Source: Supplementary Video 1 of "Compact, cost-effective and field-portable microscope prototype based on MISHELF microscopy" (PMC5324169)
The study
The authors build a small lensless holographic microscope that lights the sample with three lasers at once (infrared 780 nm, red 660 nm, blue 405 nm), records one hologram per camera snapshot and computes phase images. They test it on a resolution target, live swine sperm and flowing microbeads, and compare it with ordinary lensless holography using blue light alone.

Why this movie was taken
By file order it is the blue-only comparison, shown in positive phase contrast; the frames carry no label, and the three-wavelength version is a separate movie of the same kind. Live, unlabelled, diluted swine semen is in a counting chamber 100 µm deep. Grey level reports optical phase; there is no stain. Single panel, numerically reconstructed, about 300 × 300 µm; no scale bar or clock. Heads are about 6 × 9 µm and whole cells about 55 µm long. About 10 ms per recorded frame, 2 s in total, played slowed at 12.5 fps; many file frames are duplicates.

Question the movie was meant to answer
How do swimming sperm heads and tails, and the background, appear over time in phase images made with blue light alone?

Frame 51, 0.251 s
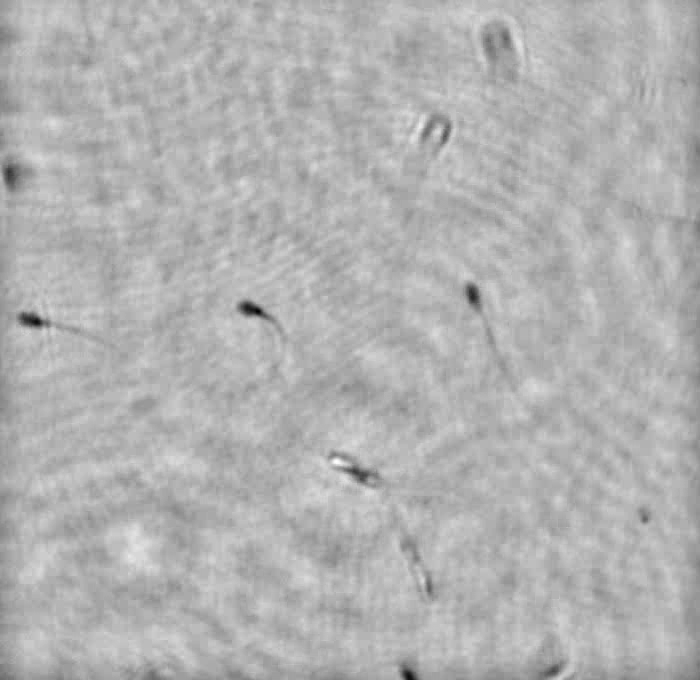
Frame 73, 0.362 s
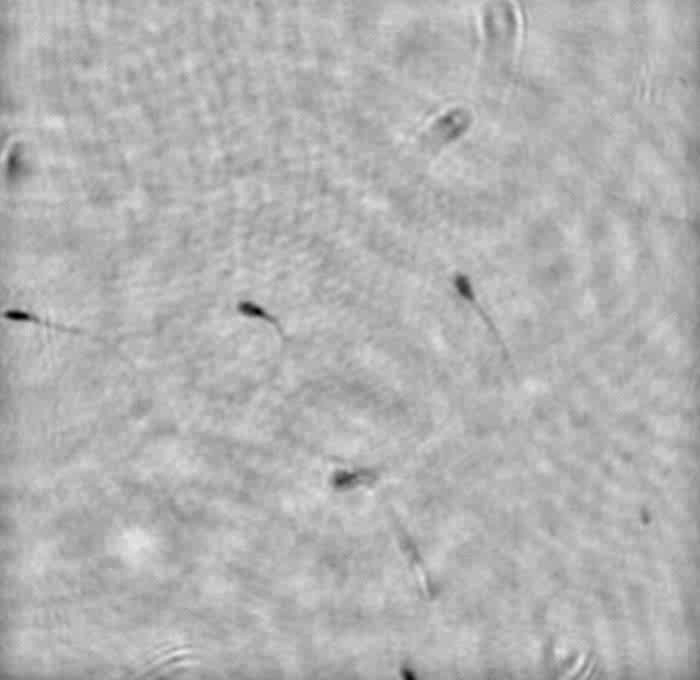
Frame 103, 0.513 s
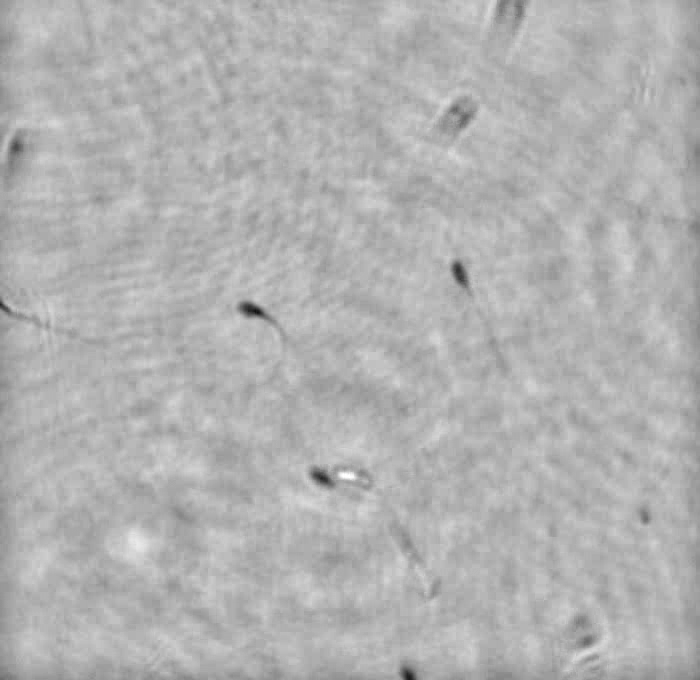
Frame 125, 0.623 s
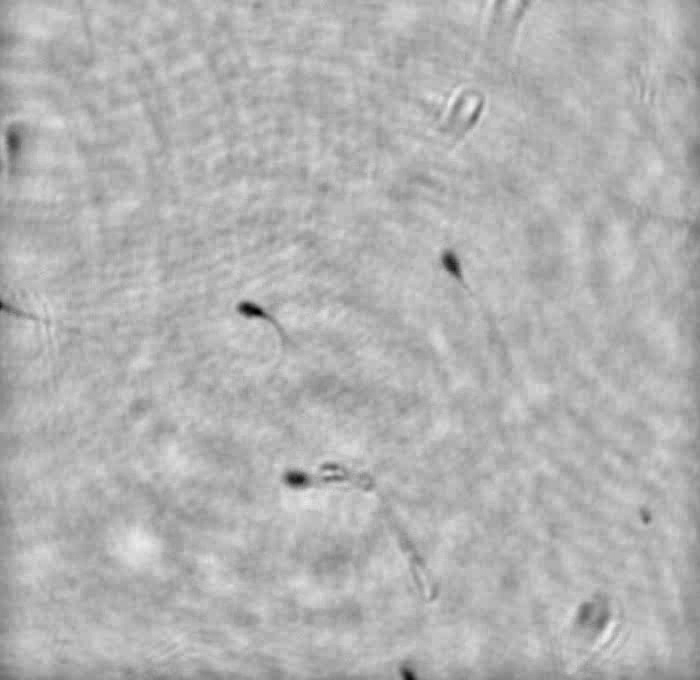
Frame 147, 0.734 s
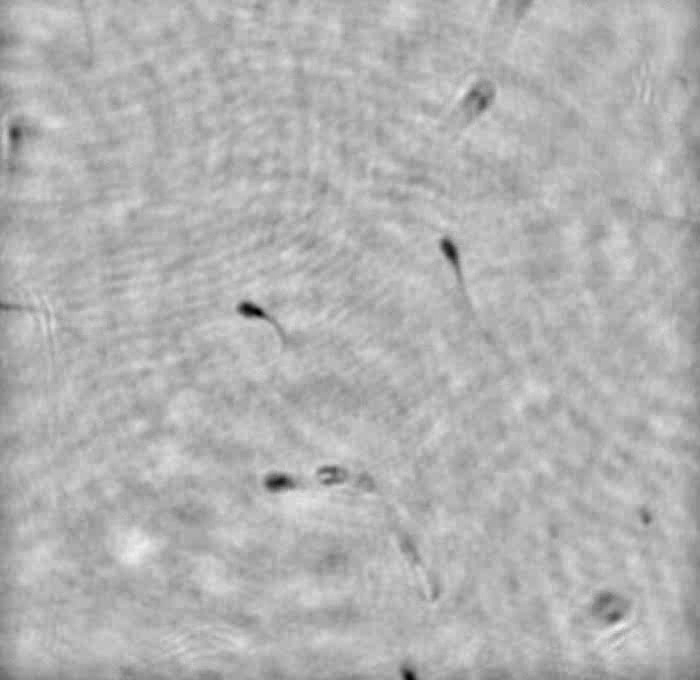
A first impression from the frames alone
The head leans to alternate sides at successive edge-on views, indicating full rolls and a fixed lean toward one flat face. Frames: at fades near 0.17, 0.45, 0.68, 0.935, 1.196, 1.43, 1.714 and 1.94 s the thin or bright head leans one way. At the fades between them, near 0.29, 0.57, 0.80, 1.055, 1.58-1.60 and 1.83 s, it stands nearly upright, on the other side of the swimming axis. The alternation holds through nearly every sampled fade. Inference: two edge-on views per turn give about 4 turns per second, and strict alternation argues for complete rolls rather than rocking back and forth. A lean locked to roll phase also suggests the head is set at an angle to the flagellum in the thin direction of the flattened head, or that the beat has a standing bend toward one face. A planar image normally hides this asymmetry. Beat-driven yaw of about 30 per second overlies the lean, so each single angle is noisy.

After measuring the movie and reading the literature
Rolling boar sperm's head tilts toward one face
In one free-swimming boar sperm of three measured, the flat head leaned to the opposite side at each successive edge-on view (16 of 16 in about two seconds), as expected if the cell turns fully over about four times a second with its front end tilted mainly toward one flat face.

Limits first: this rests on one cell in one recording. The sperm image movies compared are versions of the same 200 frames, and no 3D test of head orientation could be run.

A boar sperm head is a flat paddle. As the right-hand cell swims, the paddle repeatedly turns edge-on and nearly vanishes. The first reader noticed that at successive vanishings the head leans to opposite sides. That is correct. In a frame moving with the cell, head angle swings at 3.94 Hz while darkness pulses at 7.86 Hz, almost exactly double. At 16 of 16 predicted edge-on moments the sign alternates, in the blue-only movie and in the cleaner three-wavelength version, though three or four blue values are only about 2 degrees. An immobile cell shows about 0.2 degree at that frequency, against 9 in the swimmer.

The reader's argument that alternation proves complete rolls is not sufficient: a head rocking from edge to edge with the same face up would alternate too. The beat helps. Side-to-side head motion has lines at 31.2 and 39.0 Hz and almost nothing at the midpoint, 35.1 Hz. A flat beat on a cell that rolls right over is mirrored at every other face view, which removes the middle line; rocking should keep it. Full rolling is therefore the strong favourite for this cell. The evidence is not spotless: the 39 Hz line is below the largest shuffle value, beat phase scatters and breaks down late, and a direct flip/no-flip demodulation did not separate the two. The two other swimmers have paired lines too, but with a substantial middle value.

The lean is largest edge-on. The edge-on part exceeds the face-on part about fivefold by displacement and two- to fivefold by slope, and the sign reverses near the neck. So the tilt is mainly, not purely, toward one flat face. A bent neck is not shown: the start of the tail swings with the head, and the residual bend depends on fit and reconstruction. The simplest untested reading is that the whole front of the cell precesses as it rolls.

Of three swimmers measured, the lean is clear in one, marginal and not strictly alternating in the second, and undetected in the third's short track.

The source passages read do not discuss rolling or lean; Fig. 5 shows first frames, Fig. 6 and Video 5 positions only. Full rolling is already reported in human and bovine sperm, and precession of a tilted head has been simulated. What remains new is small: the tilt's direction relative to the flat face in one boar sperm, and a way to test for rolling in a plain 2D movie.

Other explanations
1) Rocking from edge to edge with the same face up: this also alternates the lean, so the first reader's argument alone does not exclude it. It predicts a 35.1 Hz line, which is missing in this cell; not excluded in the other two. About 8% for this cell. 2) Beat yaw sampled by chance at fades: against, narrow 3.9 Hz peak at twice the shuffle maximum and 16/16 signs in both reconstructions. <1%. 3) Reconstruction artefact in thin heads (bright, sign-flipped heads): the lean remains in the three-wavelength images and in dark frames around fades, but both use the same raw recording. <3%. 4) Tilt in the plane of the flat head: predicts extremes at face-on; a minor face-on part exists. As the main cause, about 8%. 5) Sampling alias: the beat could be 65 rather than 35 Hz at about 100 frames/s; line spacing is unchanged. Rates would be about 10% lower at the camera's stated 90 fps.

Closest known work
Nearest: PMC11809349 (opened, passages): simulations in which the rolling sperm head precesses at a tilt angle like a spinning top, arguing that head orientation has been overlooked. Same: a tilt that turns during swimming. Differs: simulation; asymmetry imposed as a side shift or static curvature. Left as new: a measured tilt in one boar sperm, mainly normal to the flat face. PMC6199306 (opened): bovine head spin and helical/ribbon tracks by on-chip holography; no lean-versus-face result in the passages read. PMC8249298 (opened): human sperm roll one way at 7.8 turns/s, rolling versus wobbling settled by 3D flagellum tracking; same conclusion on full rolls, other species and method. PMC8387022 (opened): bovine rolling seen as head brightness changes, reversing beat asymmetry; rolls irregular, unlike here. PMC4354980 (opened): mouse episodic and abortive rolling with head-plane tilt. PMC6023239 (opened): mouse roll and counter-roll; bull helical track. PMC10729817 and PMC8217517: search openings only.

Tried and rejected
Centroid tracking lost the head in faded frames; replaced by a moving frame along a smooth path. Flip versus no-flip demodulation did not discriminate. Roll handedness not obtained: single-plane images hold no depth signal I could use, and Video 5 tracks are not identified with cells. A head-to-tail bend at roll frequency (5.7-6.5 deg) barely exceeds the shuffle maximum (4.6-5.2), and proximal-tail slope varies with method and reconstruction (8-10 deg; 6.4 and 2.9 deg), so a bent neck is not claimed. Left swimmer too short. Defocused upper cells were not measured.

